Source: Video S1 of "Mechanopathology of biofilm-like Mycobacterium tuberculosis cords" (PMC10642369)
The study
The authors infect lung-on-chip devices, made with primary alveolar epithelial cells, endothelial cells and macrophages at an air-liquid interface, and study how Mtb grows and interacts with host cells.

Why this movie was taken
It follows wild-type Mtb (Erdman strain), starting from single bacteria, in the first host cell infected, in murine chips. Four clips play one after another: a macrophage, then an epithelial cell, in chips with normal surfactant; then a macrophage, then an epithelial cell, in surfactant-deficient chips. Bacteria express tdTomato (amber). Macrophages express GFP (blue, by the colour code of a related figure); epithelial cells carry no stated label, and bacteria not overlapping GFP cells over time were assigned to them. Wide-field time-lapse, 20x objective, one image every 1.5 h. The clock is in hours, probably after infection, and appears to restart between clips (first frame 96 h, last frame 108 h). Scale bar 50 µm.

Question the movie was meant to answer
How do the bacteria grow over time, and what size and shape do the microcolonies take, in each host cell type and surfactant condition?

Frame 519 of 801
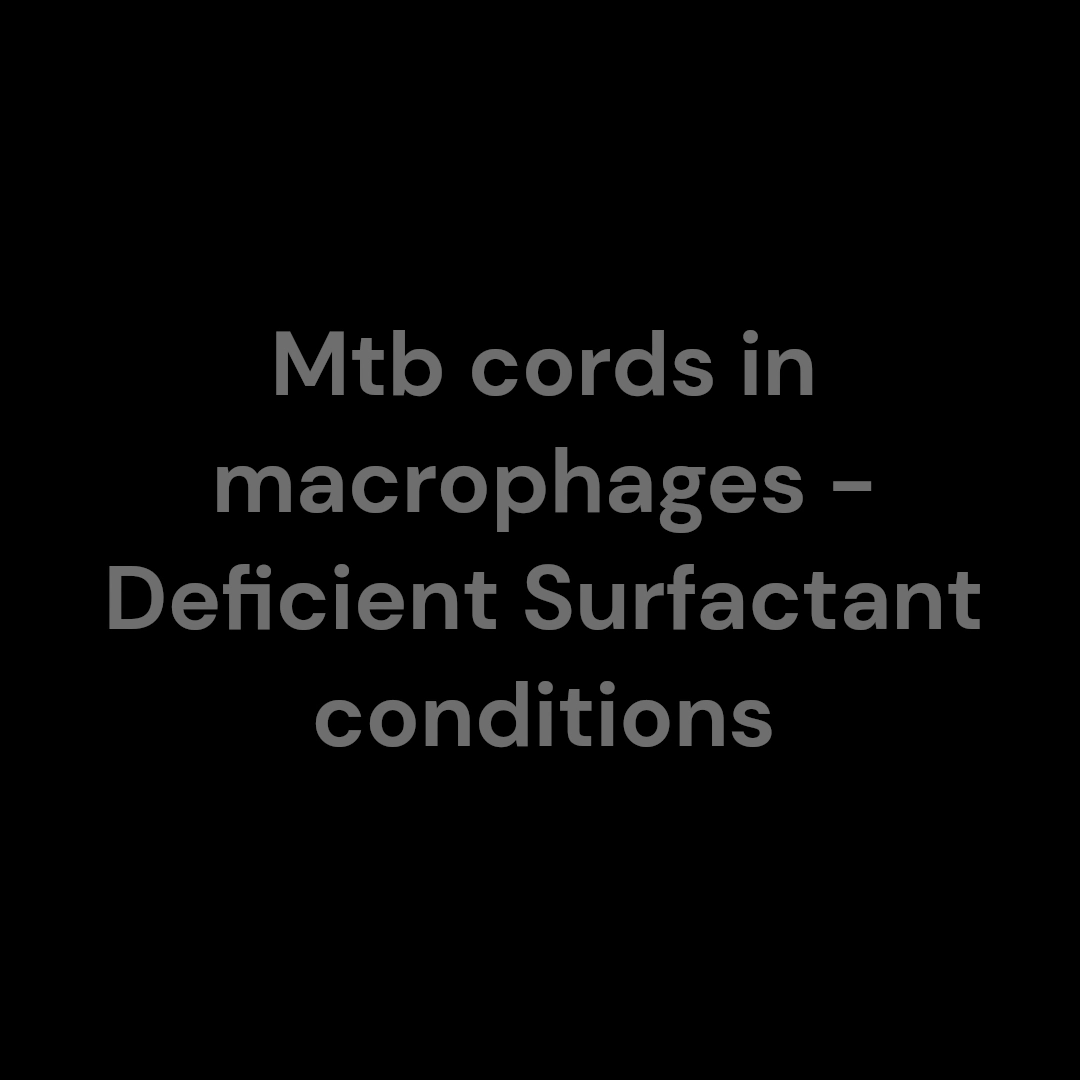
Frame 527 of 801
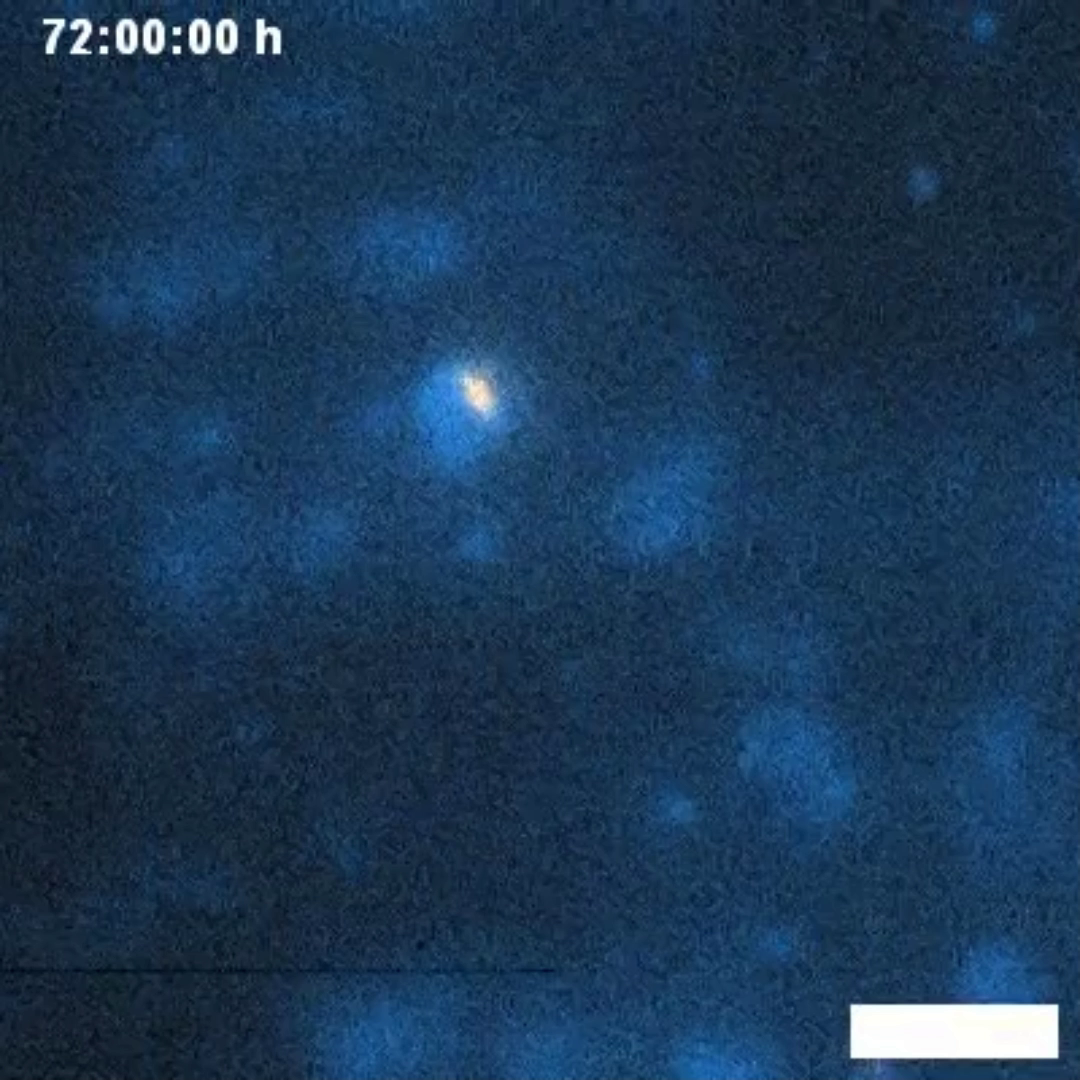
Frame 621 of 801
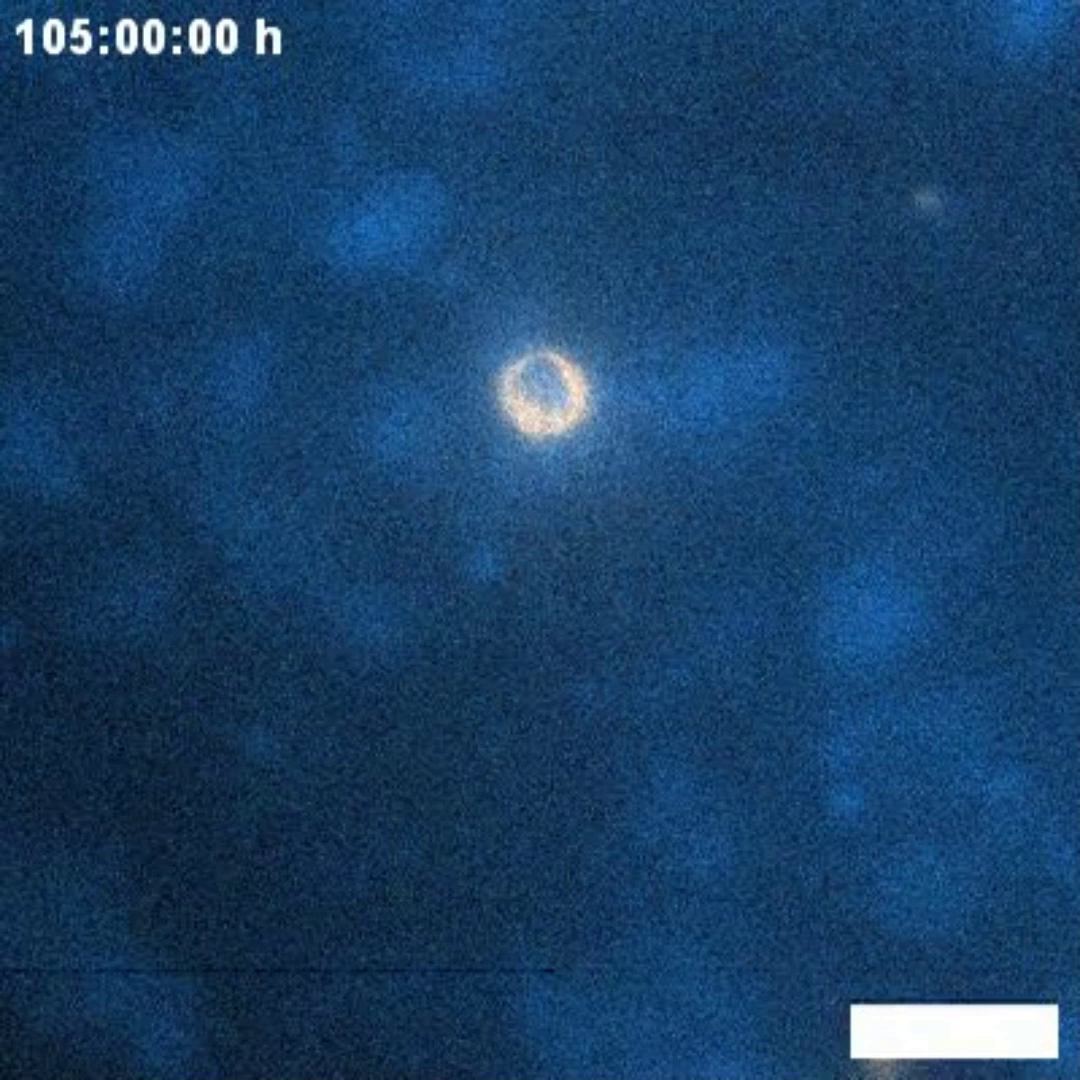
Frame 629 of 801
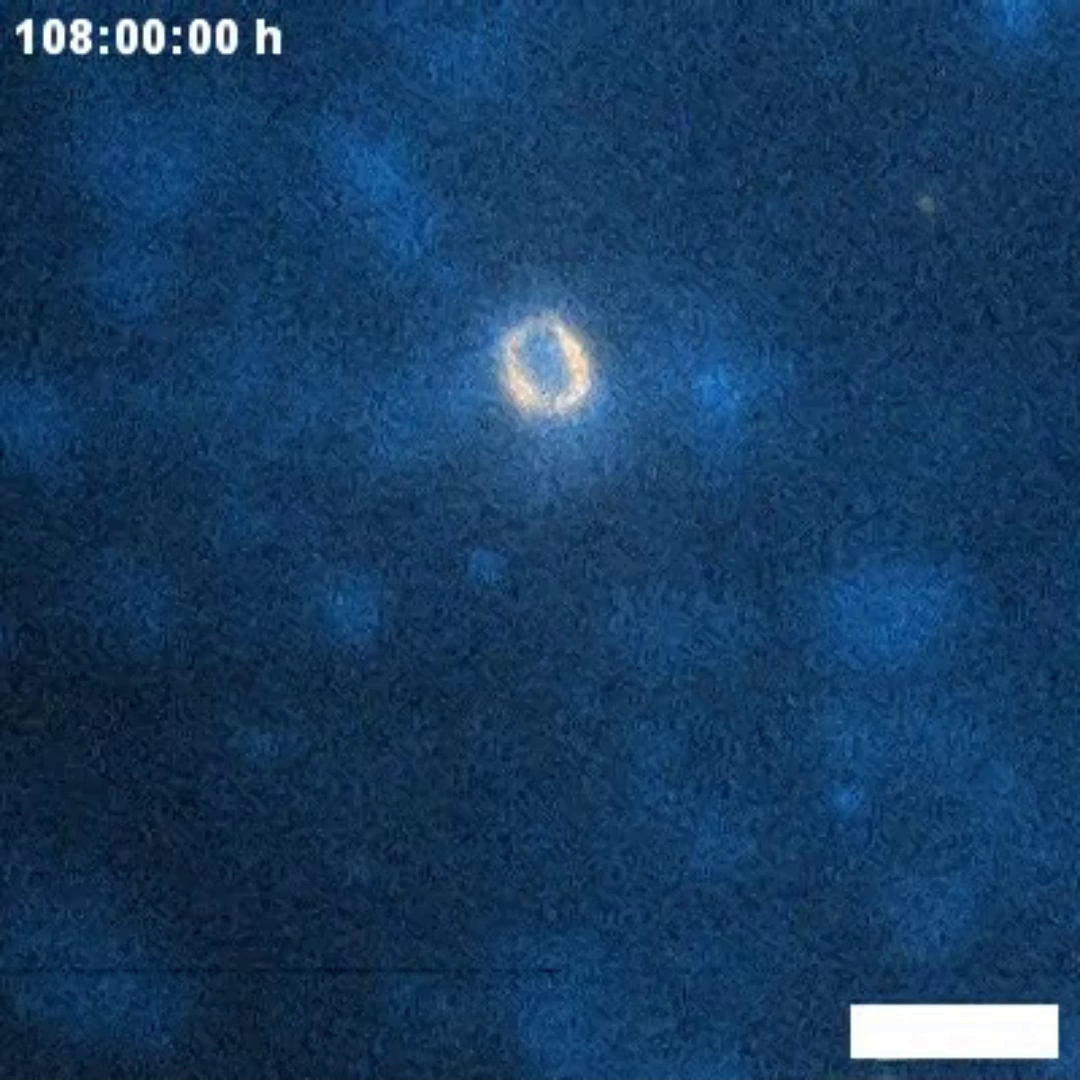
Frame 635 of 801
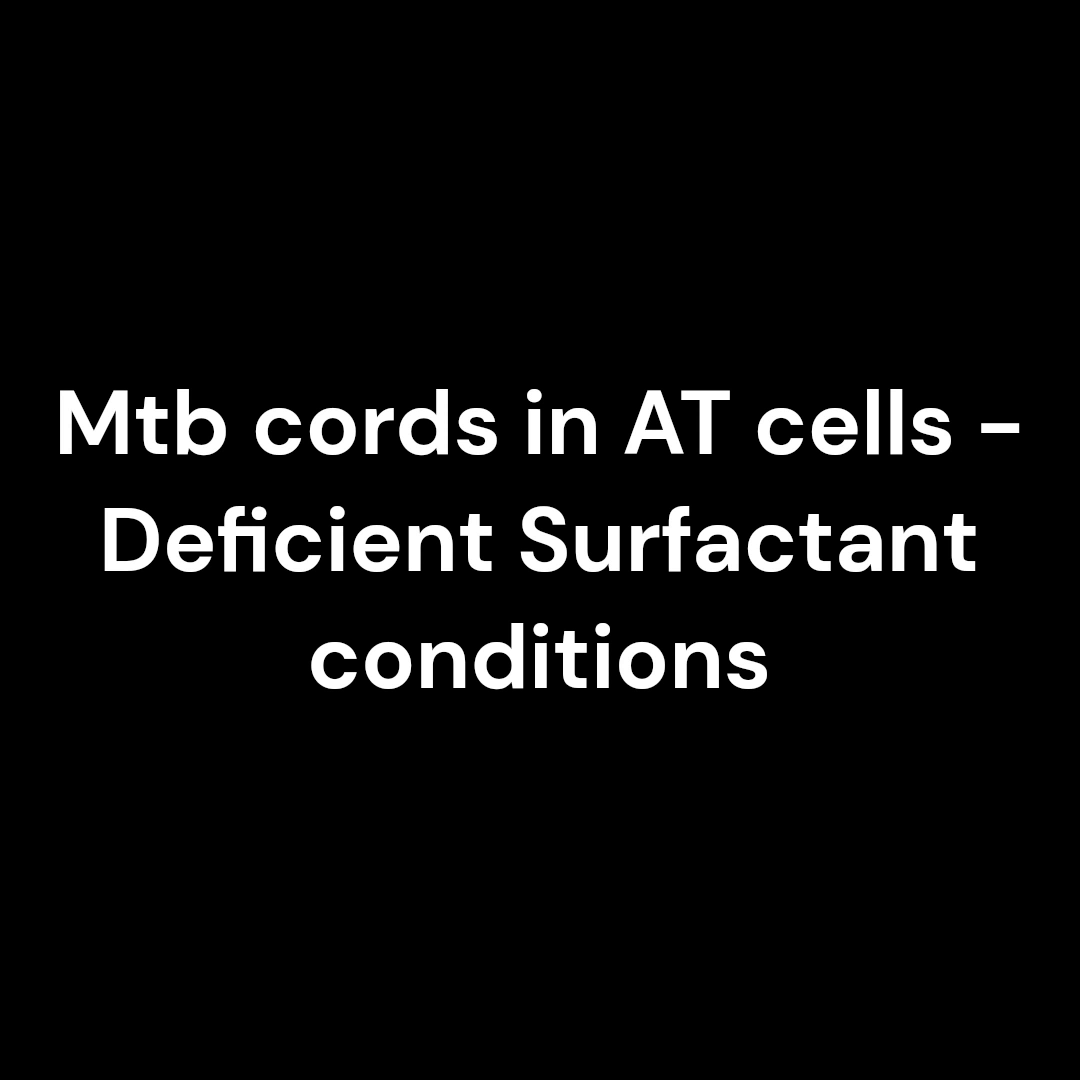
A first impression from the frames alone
The cord changes sides of the macrophage body, and its concave face keeps facing the GFP. Frames: the short rod lies at the macrophage's upper edge at 72 h and under the GFP body at 78 h. At 85.5 h it is a crescent on one flank, concave toward the GFP. By 93 h it is a crescent on the opposite flank, with reversed concavity that again faces the GFP. The earlier notes describe curling but not this reversal. Inference: a curvature fixed in the bacterial bundle could keep its shape only if the whole cord turned with the cell. The cord may be bent along a host surface (cell cortex, nucleus or vacuole), or the macrophage contents may rotate or the cell may roll. Later growth would then close the ring along this path. A blurred second macrophage replacing the first is an alternative.

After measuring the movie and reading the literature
Curved TB cord swings around inside macrophage
In one of the three macrophage-associated cords checked, a curved bundle of tuberculosis bacteria did not flip its bend but turned as a whole through roughly half a circle before closing into a ring; what turned it is not known.

What is untested comes first. Nothing in this movie labels a nucleus or membrane, so what moved the cord cannot be decided, and the event is single: 1 of 5 wild-type cords measured, 1 of 3 with macrophages.

What is seen is clear. The first reader compared stills in which a crescent lay on one flank of a macrophage at 85.5 h and on the other at 93 h with its bend reversed. The frames between show the crescent swinging down the left flank, lying along the bottom at 88.5-90 h and climbing the right flank by 91.5 h. Its hollow side points to 7, 31, 63, 98, 158 and 162 degrees in turn. Projected length stays 17-21 µm, so it did not tip over, and the background does not rotate. No bend reversed: one curved body turned about 150-170 degrees while curling tighter, then closed into a ring.

Does the hollow side keep facing the macrophage? Close to the cord, yes at 12 of 12 points, but bacterial glow contributes. Farther out, where glow is balanced, yes at 7 of 7 points from 88.5 to 97.5 h, and not at 84-87 h or 99 h. That half of the claim is narrowed accordingly.

The simplest cause is the host cell or transport within it. The rod was already turning 42 degrees rms per step; such steps give this net turn about 10% of the time, about 2% if all in one sense (post hoc). Macrophages move in 3D here, and they rotate small cargo. Against this, the cord in the normal-surfactant macrophage shifts about 50 µm in the image with only 7 degrees net turn, and the Video S2 cord makes no half-turn. Bending along a host surface stays possible, since EM shows a cord arched along an epithelial nucleus, but clip 1's late bend opens away from the GFP body and the clip 4 epithelial cord curls with less GFP on its hollow side. Whether one macrophage stays with the cord throughout was not established.

Figure S1B prints what appear to be stills of this clip, ring included, but none from the swing, and the text I searched does not mention it. It labels as 92 h what looks like the movie's 87 h; the group used 2 h intervals in an earlier deficient-surfactant movie, so the turn may have taken about 12 h. The nearest opened work reports rotating bead cargo and folded hyphae. What is left as new is one cord's half-turn before ring closure: real, but biologically ordinary.

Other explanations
1. Cord slides or bends along a host surface (nucleus, vacuole, cortex): about 25%. For: far GFP on the concave side at 7 of 7 points from 88.5 to 97.5 h; EM in the paper shows a cord arched along and indenting an epithelial nucleus. Against: no far-patch preference at 84-87 h; clip 1's late bend opens away from the GFP body; the epithelial cord of clip 4 curls with less, not more, GFP on its concave side. Untested: no nuclear label.

2. Chance excursion of ordinary tumbling: about 15%, and overlapping the main reading. P about 0.10 for size, 0.02 with one sense, chosen after seeing the data.

3. Tilt or out-of-plane flip: about 4%; intermediate angles seen and length does not collapse.

4. True bend reversal in place, or stage rotation or splice: about 1%.

Add-on, not exclusive: a second macrophage replaces or overlaps the first, about 20-25%. GFP near the cord is diffuse and a neighbouring streak comes close; continuous cell identity was not established. This would weaken the GFP-facing claim but not the cord's turn.

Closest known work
NEAREST: PMC10642369 (source; opened): prints the ring outcome and cords beside nuclei. Left as new: only the half-turn before ring closure, in one cell.

PMC9512794 (opened, passages): 1 µm cargo rotates in macrophages, up to 0.15 rad/s, microtubule-dependent. Same: cargo turning in a macrophage. Differs: beads, far faster.

PMC8053999 (opened, passages): macrophages bend and fold Candida hyphae by actin-myosin. Same: long cargo curved inside a macrophage. Differs: fungus, no half-turn in the passages read.

PMC1524958 (opened, passages): inhaled magnetic particles in human alveolar macrophages reorient stochastically within minutes. Differs: small spheres, ensemble signal.

PMC7735758 (opened, passages): same chip imaging, growth rates, 3D macrophage movement; no cord rotation found in my term searches; its movies not viewed.

PMC4707385 (opened, passages): Histoplasma yeast appear to surround the macrophage nucleus as a 'crown'; no turning.

PMC4728338 (opened, passages): driven rotation of wires in other cell types; cites orientation fluctuations.

PMC10581180 (opened, passages): Cx43 and hyphal folding.

PMC5638882 (abstract only): rotation of rod-shaped cargo.

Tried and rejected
A parabola fit to all mask pixels gave low R2 (also used for clips 1-2 in a check, where the bend sign flips when the cord is nearly straight, so only axes are trusted there) and was replaced for this clip by the midline fit. A 75-px GFP direction estimate gave offsets of 58-87 degrees at 84-87 h; I first blamed neighbouring cells, but the far patch of a check agrees that GFP is not aligned then, so it counts against the claim. The hull-gap direction follows the same turn but coarsely (16, 85, 79, 78, 173 degrees), because the notch is shallow before 91.5 h. The amber speck was too faint to test rotation. A check crashed and was rerun. From 102 h the ring is nearly round (aspect 1.03-1.12) and orientation is meaningless; concave/convex blue is then also equal or slightly reversed. Literature searches for cords curling round nuclei, filament coiling in phagosomes and nuclear rotation gave no direct match.

